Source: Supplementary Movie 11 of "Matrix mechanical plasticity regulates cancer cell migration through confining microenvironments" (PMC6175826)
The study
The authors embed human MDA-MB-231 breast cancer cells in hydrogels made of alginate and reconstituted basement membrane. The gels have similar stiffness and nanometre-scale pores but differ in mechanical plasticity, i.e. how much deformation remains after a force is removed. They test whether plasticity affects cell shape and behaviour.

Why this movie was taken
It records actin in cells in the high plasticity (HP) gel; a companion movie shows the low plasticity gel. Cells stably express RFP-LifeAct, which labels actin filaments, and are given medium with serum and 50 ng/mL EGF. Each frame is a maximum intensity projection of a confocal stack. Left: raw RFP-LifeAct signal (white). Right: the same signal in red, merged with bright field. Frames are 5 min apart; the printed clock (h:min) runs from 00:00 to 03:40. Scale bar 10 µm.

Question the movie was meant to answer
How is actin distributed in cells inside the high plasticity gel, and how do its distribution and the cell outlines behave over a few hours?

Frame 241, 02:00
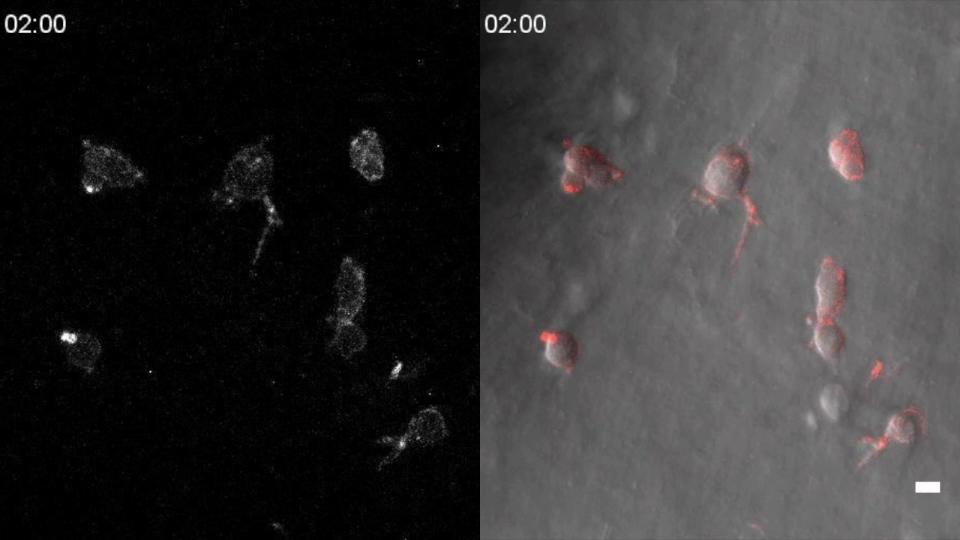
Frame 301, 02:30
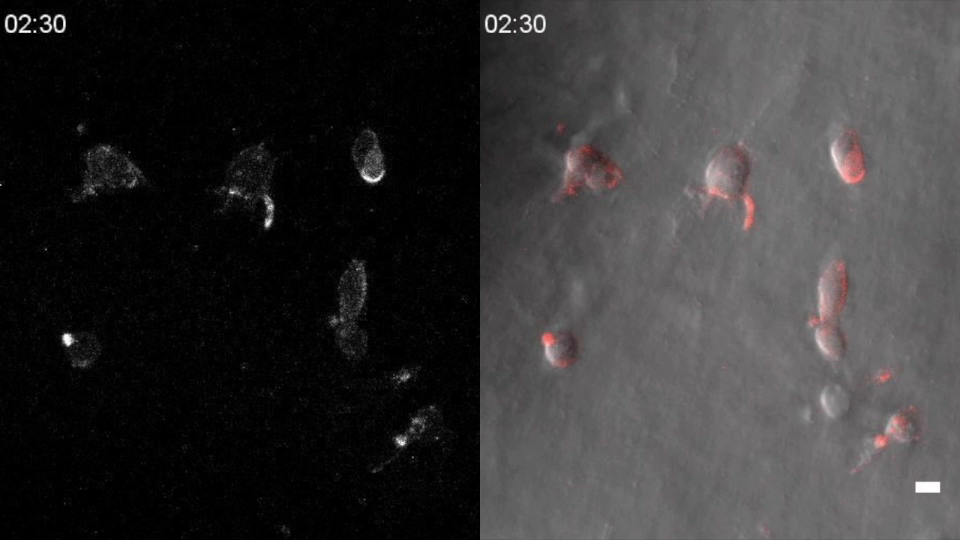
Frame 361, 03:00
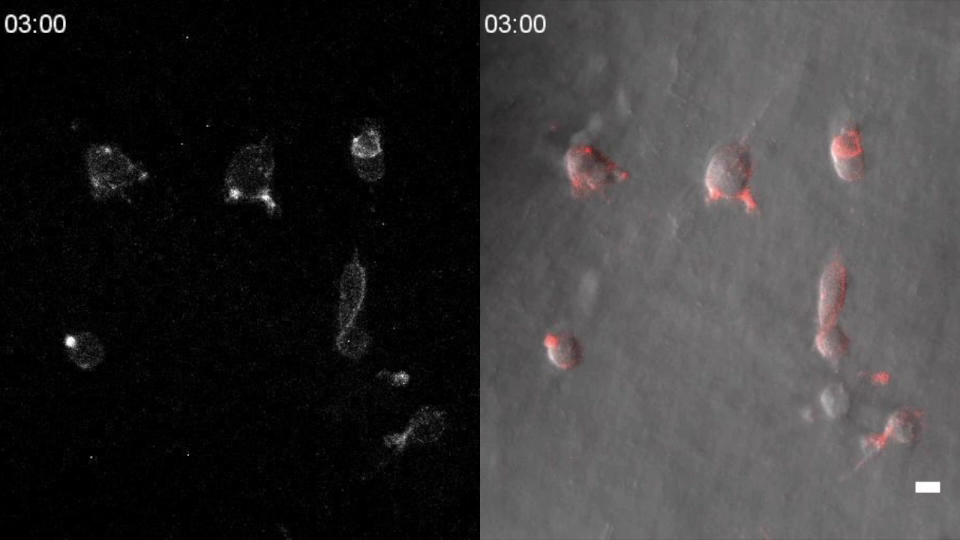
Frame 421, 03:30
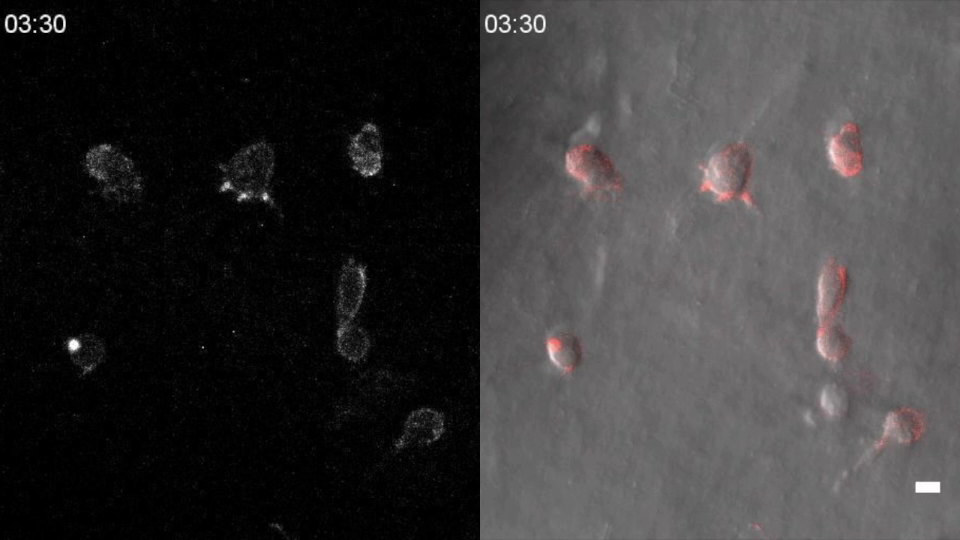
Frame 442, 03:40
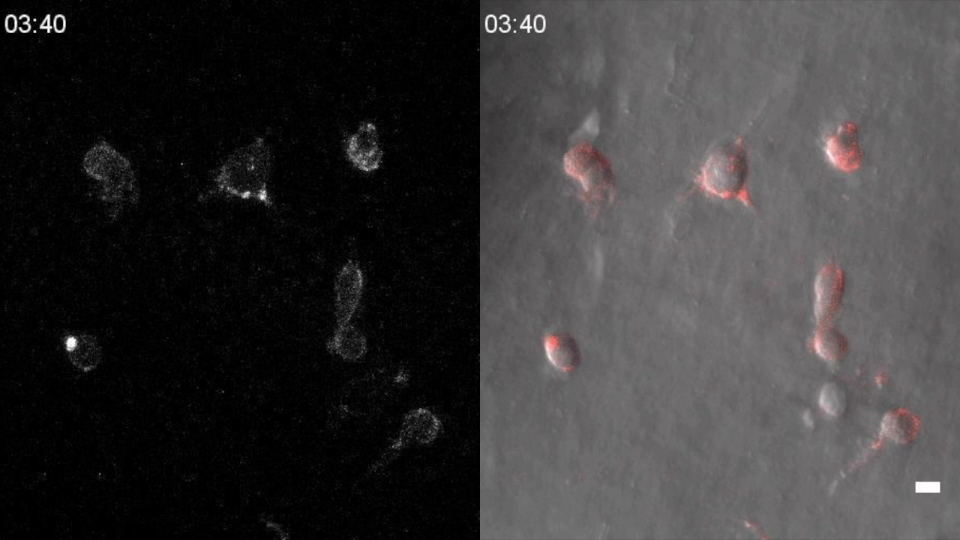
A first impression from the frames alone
The actin-rich cortical domain switches ends in a confined, non-migrating cell. Seen: LifeAct moves between the two lobes across a narrowed waist. It is even at 02:00, a band at the waist at 02:05, in the upper lobe at 02:20, a lower crescent at 02:30 and 02:50, in the upper lobe with a sharp rim and a dim lower lobe at 03:00, and low again from 03:05. Some reversals fit within one 5 min interval, and the body stays in place. Known: end-to-end cortical oscillations occur in dividing cells and in some rounded or microtubule-depleted cells, usually with faster cycles. Inference: two competing contractile poles exchange cytoplasm, with the gel holding the cell still. The timing is irregular and probably undersampled.

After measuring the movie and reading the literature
Trapped cancer cell's actin repeatedly changes ends
In one cancer cell held in a soft gel, the brightest actin swapped ends irregularly at least four times in under four hours, and at least once this followed a large actin-poor bulge that later built its own actin edge.

What cannot be tested comes first. The movie is a single-label projection at 5 min, so membrane detachment, myosin, lobe volume and tilt in depth are all untested. The cause is therefore open.

The end-switching itself is real in one cell. The file holds 45 true images, with negligible drift and saturation. In the upper-right cell the lower-minus-upper LifeAct index goes from +0.39 at 02:45 to -0.26 at 03:00 and +0.31 at 03:10, against a resampling error near 0.04. Total signal hardly changes (CV 0.07), so label is redistributed. Four upper-dominant episodes occur, near 20, 90, 140 and 180 minutes; three clear the noise well, and the third of the four is weak. It begins before the reader's window, is irregular, and the cell centroid ranges over 9 µm along its axis.

The best reading is large blebs, for at least part of this. One episode of four shows the whole sequence (01:20-01:55): a dim rimless lobe beyond a sharp rim that stays put, then a new actin edge on the lobe while the old line fades. This is the established bleb cycle. Two episodes are partial: at 00:20 the body swells dimly without an internal line, and at 02:55 the internal rim has moved from where the edge was. The fourth, 02:20, goes against it, since the lower lobe dims while shrinking. Other results against: at 02:00-02:10 the advancing end is bright; newly entered area is dim even when the low end is actin-rich, so dimness is partly an edge effect; and edge motion does not track actin position over the whole series. A two-pole oscillator and rotation in depth remain live.

At the 0.08 threshold, two of six high plasticity cells reverse, this one six times and a protrusive neighbour twice; none of eight objects in the shorter low plasticity movie does, though two reverse once at 0.05. This is no evidence of a plasticity effect. Three other movies were too sparse to test.

The source prints this cell, unmarked, in Fig. 3a; its oscillation plots measure protrusion length, and no passage found discusses blebs or end-switching. The nearest opened paper, PMC9395190, already shows alternating contraction at two ends of non-migrating cells in 3D, faster and in fibroblasts. What is left is one irregular example in a plastic nanoporous gel. Fast volumetric imaging with membrane and myosin markers would decide.

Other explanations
(1) Self-sustained two-pole actomyosin oscillator, the first reader's view (about 20%): for, repeated reversals, conserved signal, and 02:20, where a lobe loses actin without new outline; against, irregular intervals, no flow or myosin data, antiphase lobe sizes not demonstrated. Not exclusive of blebs. (2) Rotation or tilt in depth (about 15%): for, only maximum projections, and a moving rim at 02:50-03:00; against, new dim outline and in-place new edge at 01:25-01:50. (3) Two overlapping cells (about 4%): against, area 206-317 µm2 is one cell's size and early images show one body. (4) Division (about 2%): no completed cleavage seen. (5) Invadopodia-like protrusion cycles alone (about 4%): fits the thin upper extension before 01:20, not round dim lobes. (6) Drift, saturation, repeated frames: excluded.

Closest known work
Nearest opened: PMC9395190: 3T3 fibroblasts in cell-derived matrix with contractile dipoles alternating at both ends, periods about 5-8 min; non-migrating cells do it too; cytoplasts reverse at about 36 min. Same: two-ended alternation in 3D without net migration. Differs: elongated fibroblasts, matrix displacement readout, faster and more regular. PMC3989058 (review, opened): bleb cycle; it cites shape oscillations from cortex breakage (Paluch 2005) and polar contractility (Sedzinski 2011), neither opened. PMC11327030 (opened): MDA-MB-231 become rounder with bleb-like protrusions in dense collagen; no end-switching in the passages read. Abstracts only: PMC4522647, PMC8253594 (leader blebs), PMC9016622 (MDA-MB-231 blebbing), PMC4328143 (stable blebs). PMC6175826: source, opened. Left as new: one example of irregular end-switching of LifeAct with large lobes in a nanoporous plastic gel.

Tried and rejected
Drift, saturation, repeats. Dimness of gained area as a bleb test: of 10 steps gaining at least 19 µm2 at the lower side, 7 are at or below 0.76 of retained intensity and 3 (02:00, 02:05, 02:10) are 0.86-1.10; but the 7 include steps with an actin-rich low end, so it is not specific. Edge-actin coupling over the whole series: inside the shift null. Lobe areas in antiphase: not established, the boundary finder jumps between bands. Plasticity effect: too few cells. Upper-left cell shows a possible dim lobe at 03:20-03:40, by eye only. Movies 1, 12, 16 viewed, not testable.

